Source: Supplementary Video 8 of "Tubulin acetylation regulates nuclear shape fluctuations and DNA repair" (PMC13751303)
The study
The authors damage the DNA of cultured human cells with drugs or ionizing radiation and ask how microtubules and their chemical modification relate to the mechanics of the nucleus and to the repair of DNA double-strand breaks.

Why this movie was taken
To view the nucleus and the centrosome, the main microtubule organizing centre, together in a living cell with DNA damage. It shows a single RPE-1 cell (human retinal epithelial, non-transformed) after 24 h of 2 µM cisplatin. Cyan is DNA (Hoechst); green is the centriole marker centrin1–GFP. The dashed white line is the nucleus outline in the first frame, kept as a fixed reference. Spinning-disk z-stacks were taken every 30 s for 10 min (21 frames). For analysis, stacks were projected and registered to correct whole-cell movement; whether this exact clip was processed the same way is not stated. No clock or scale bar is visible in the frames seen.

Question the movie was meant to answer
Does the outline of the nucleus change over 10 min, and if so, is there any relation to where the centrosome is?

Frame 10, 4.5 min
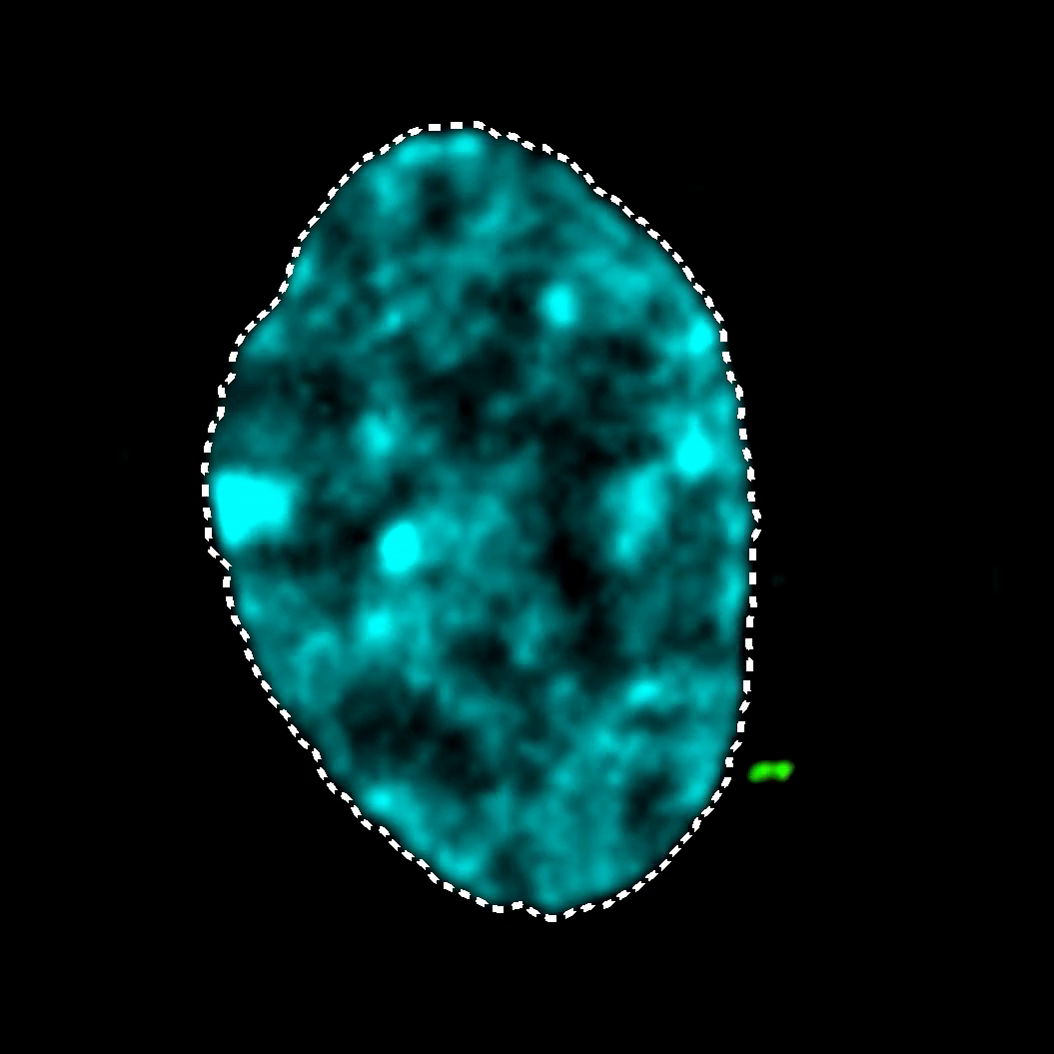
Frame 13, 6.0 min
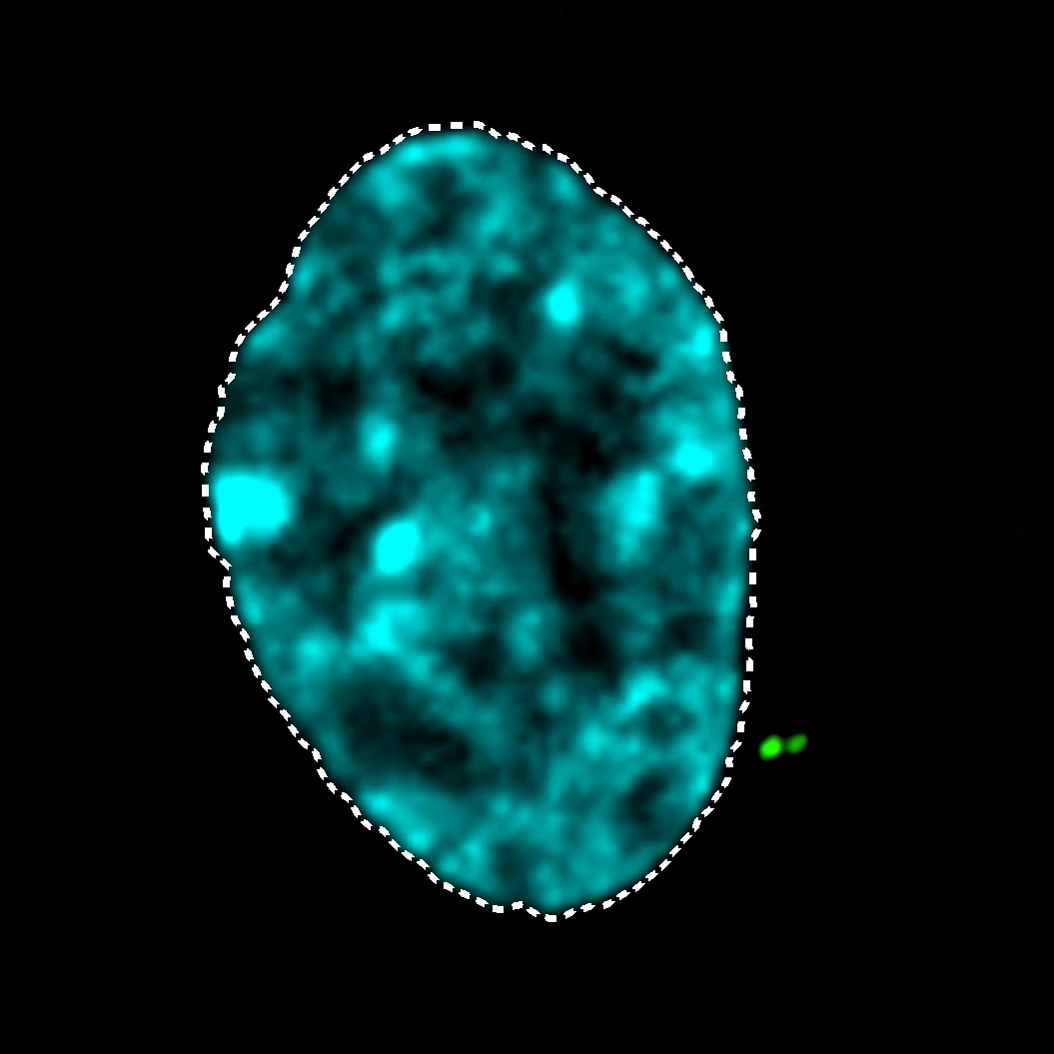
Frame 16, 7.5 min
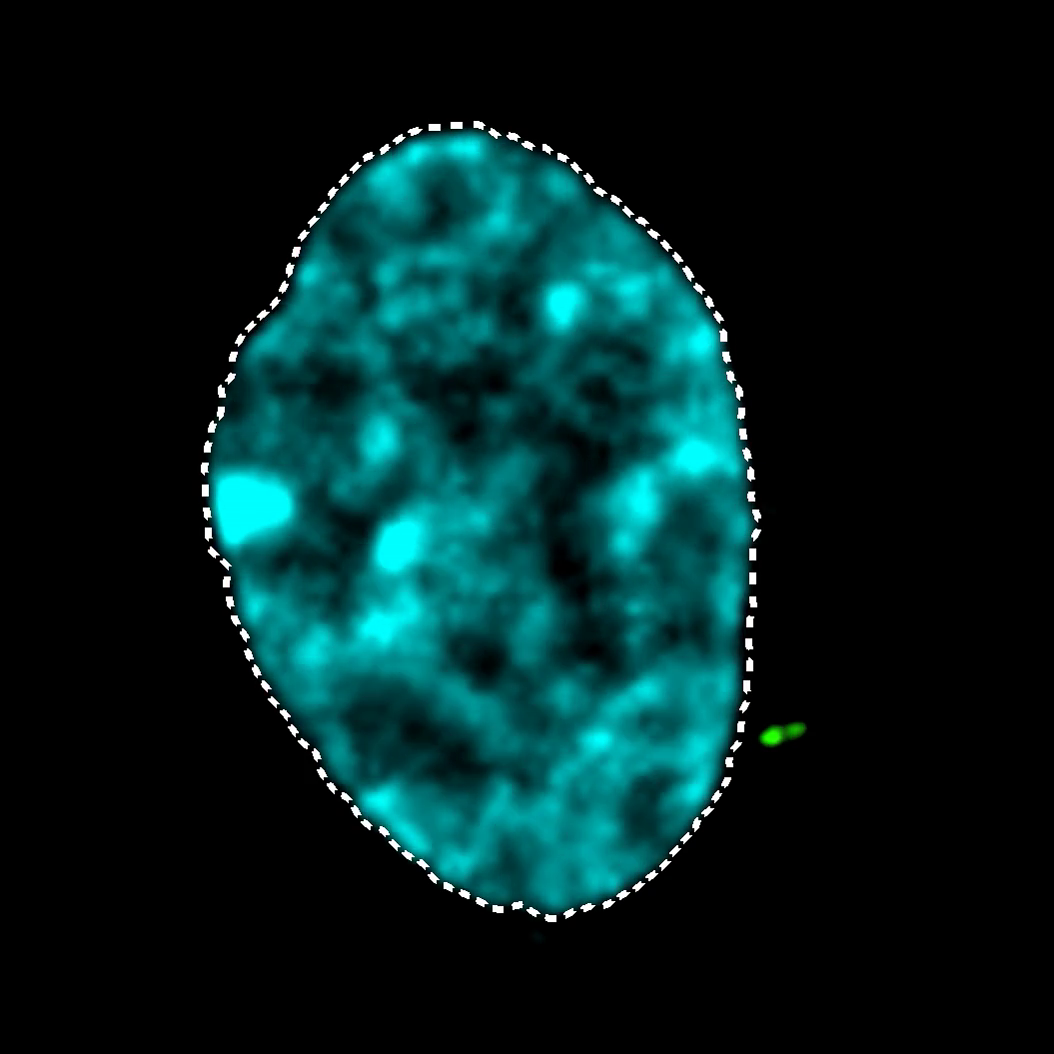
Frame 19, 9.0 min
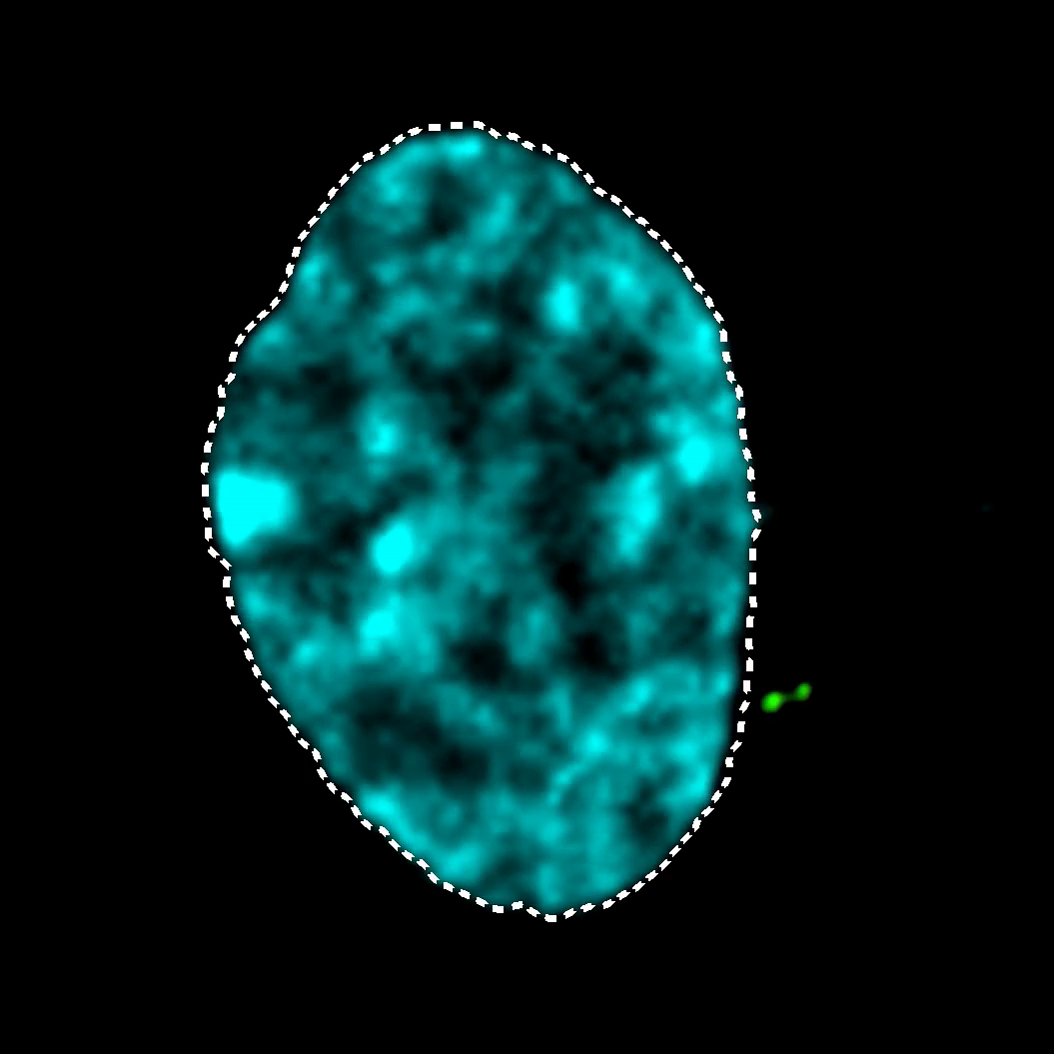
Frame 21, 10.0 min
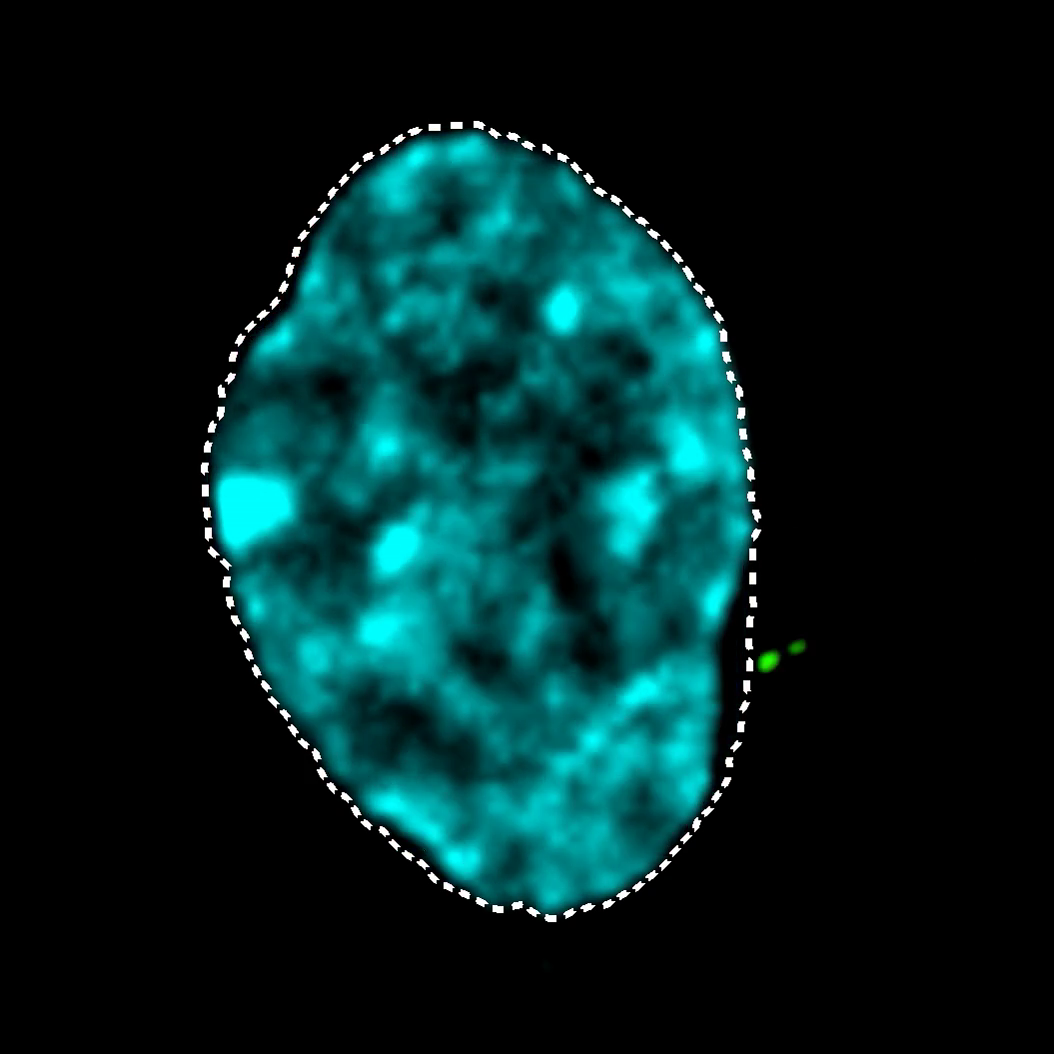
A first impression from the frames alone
A local dent forms opposite the moving centrosome without contact. Frames: the edge keeps its starting outline for about 7.5 min, flattens from 8.0 min, and becomes a true concavity by 10.0 min. The near centriole ends opposite the deepest part but stays outside the starting outline, and the gap to the chromatin widens as the dent deepens. So the centrosome body does not press on the envelope, and a pull straight toward the centrosome would have the wrong sign. Established knowledge: microtubules growing from the centrosome can push on the envelope. Inference: force is transmitted across the gap, most simply by microtubule pushing, on a lamina and chromatin shell that resisted earlier. A cause outside the centrosome (actin, nearby organelles, roll of the nucleus in projection) is not excluded.

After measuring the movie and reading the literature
Nucleus dents beside the centrosome, as already published
In one DNA-damaged human cell, the side of the nucleus next to the centrosome caves in over the last minutes of the movie; the dent is real, but the source paper already reports and quantifies this effect using this same video.

Missing first: this movie has one cell, one dent, and no microtubule, membrane or depth information. The cause cannot be tested in it.

The dent is real in this 1 of 1 cell. The flank of the nucleus nearest the centrosome moves inward by about 22 px on average by the last frame, against early noise of about 1.5 px, and three brightness thresholds agree. From frame 18 the site is the deepest, or within the top 2.2%, of the whole outline. Chromatin behind it moves inward too: all 7 grid patches there move 2-10 px, and one chosen patch 16 px.

Several measurements go against a simple story. Other edges retract in the last two frames and projected area falls by 3.5%. Summed over the clip, the edge opposite the centrosome changes second most. Some distant chromatin moves as far as chromatin near the dent. Step-by-step changes in centrosome position and dent depth do not correlate.

The first reader's description also needs narrowing. Most of the deepening comes in the last two intervals. The centriole-to-chromatin gap does not widen steadily: it stays at 37-48 px through frame 20 and reaches 49 px only in the last frame. And a gap between centrin and Hoechst does not show that nothing touches the membrane, since neither dye marks the centrosome's outer material or the envelope. The inward sign does argue against a simple pull toward the centrosome (inference).

Pushing by centrosomal microtubules remains the best explanation, mainly because of the paper's own population data: larger fluctuations near the centrosome in 22-24 cells, and loss of fluctuations with nocodazole, paclitaxel or αTAT1 depletion. In Video 2, single nocodazole, siαTAT1 and siKIF5B nuclei reach 1.3-3.3% of radius, against 5.1%, intermittently, in siCtrl and 6.5% here: one cell each, only suggestive. Video 7 shows a second dent but no centrosome.

I checked whether the dent site precedes the centrosome's arrival. Before frame 18 it is not reliably distinct from other parts of the outline, so I do not claim it.

The source paper already reports the core finding: Fig. 2e uses stills from this video, Fig. 2f,g relate fluctuations to centrosome angle, and the text proposes force from centrosomal microtubules. A reviewer also summarises the centriole dependence. The figure images could not be opened. The nearest independent paper opened, PMC12174318, reports microtubule-dependent invaginations in other damaged cells. Only the gap, sign and timing in one cell are left over. The finding is genuine, expected and already in print.

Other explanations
(a) Global event (cell contraction, actomyosin, tilt): about 15%. For: other edges retract in f20-21, area falls 3.5%, opposite-side bins are second highest, some distant chromatin also moves. Against: the deepest change is local to the centrosome side, and far patches fit only 0.14 degree in-plane rotation and under 1 px translation; that does not exclude roll out of plane, which needs z.
(b) The centrosome with its pericentriolar cloud or attached organelles presses as a body: about 10%. For: gap stays near 40 px until f20 while the edge recedes. Against: gap is larger in f21 and the dent (about 150 px wide) is much wider than the centriole pair.
(c) A pre-existing weak flank gives way and the centrosome's arrival is coincidence: about 5%. The early flattening is too close to noise to support it.
(d) Registration, threshold or dashed-line artefact: under 2%; thresholds agree and chromatin moves too. Causes (a)-(c) can combine with microtubule pushing.

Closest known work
PMC13751303 (source, opened): same cell, same centrosome association, same mechanism proposed. What is left as new: only the measured gap, the inward sign and the timing in this one cell. Nearest independent paper opened: PMC12174318 (passages): microtubule-dependent envelope invaginations after PARP inhibitor in Brca1-deleted mouse fibroblasts, tied to break mobility; different damage and cells, no centrosome tracking in passages returned. PMC13672370 (opened with targeted terms; abstract seen): soft nuclei after mitotic slippage deformed by microtubules; no centrosome-position analysis in passages returned. PMC10076026 (abstract in search only, not opened): microtubules negatively regulate actomyosin-induced invaginations, so actin can also indent nuclei. The haematopoietic precedent is known here only through the source Discussion.

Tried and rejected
Phase correlation of the masked nucleus gave zeros because the fixed mask dominated; replaced by patch matching. First edge finder and chord concavity gave false spots at the dashed line. A fixed false spot in Video 7 was avoided with a row-based measure. My first draft's claim that the flattening precedes the centrosome's arrival from frame 13 was tested over the whole outline and withdrawn to frame 18 onward. My first statement that distant patches barely move was also too strong and is corrected. No scale bar in this movie, so distances stay in pixels.

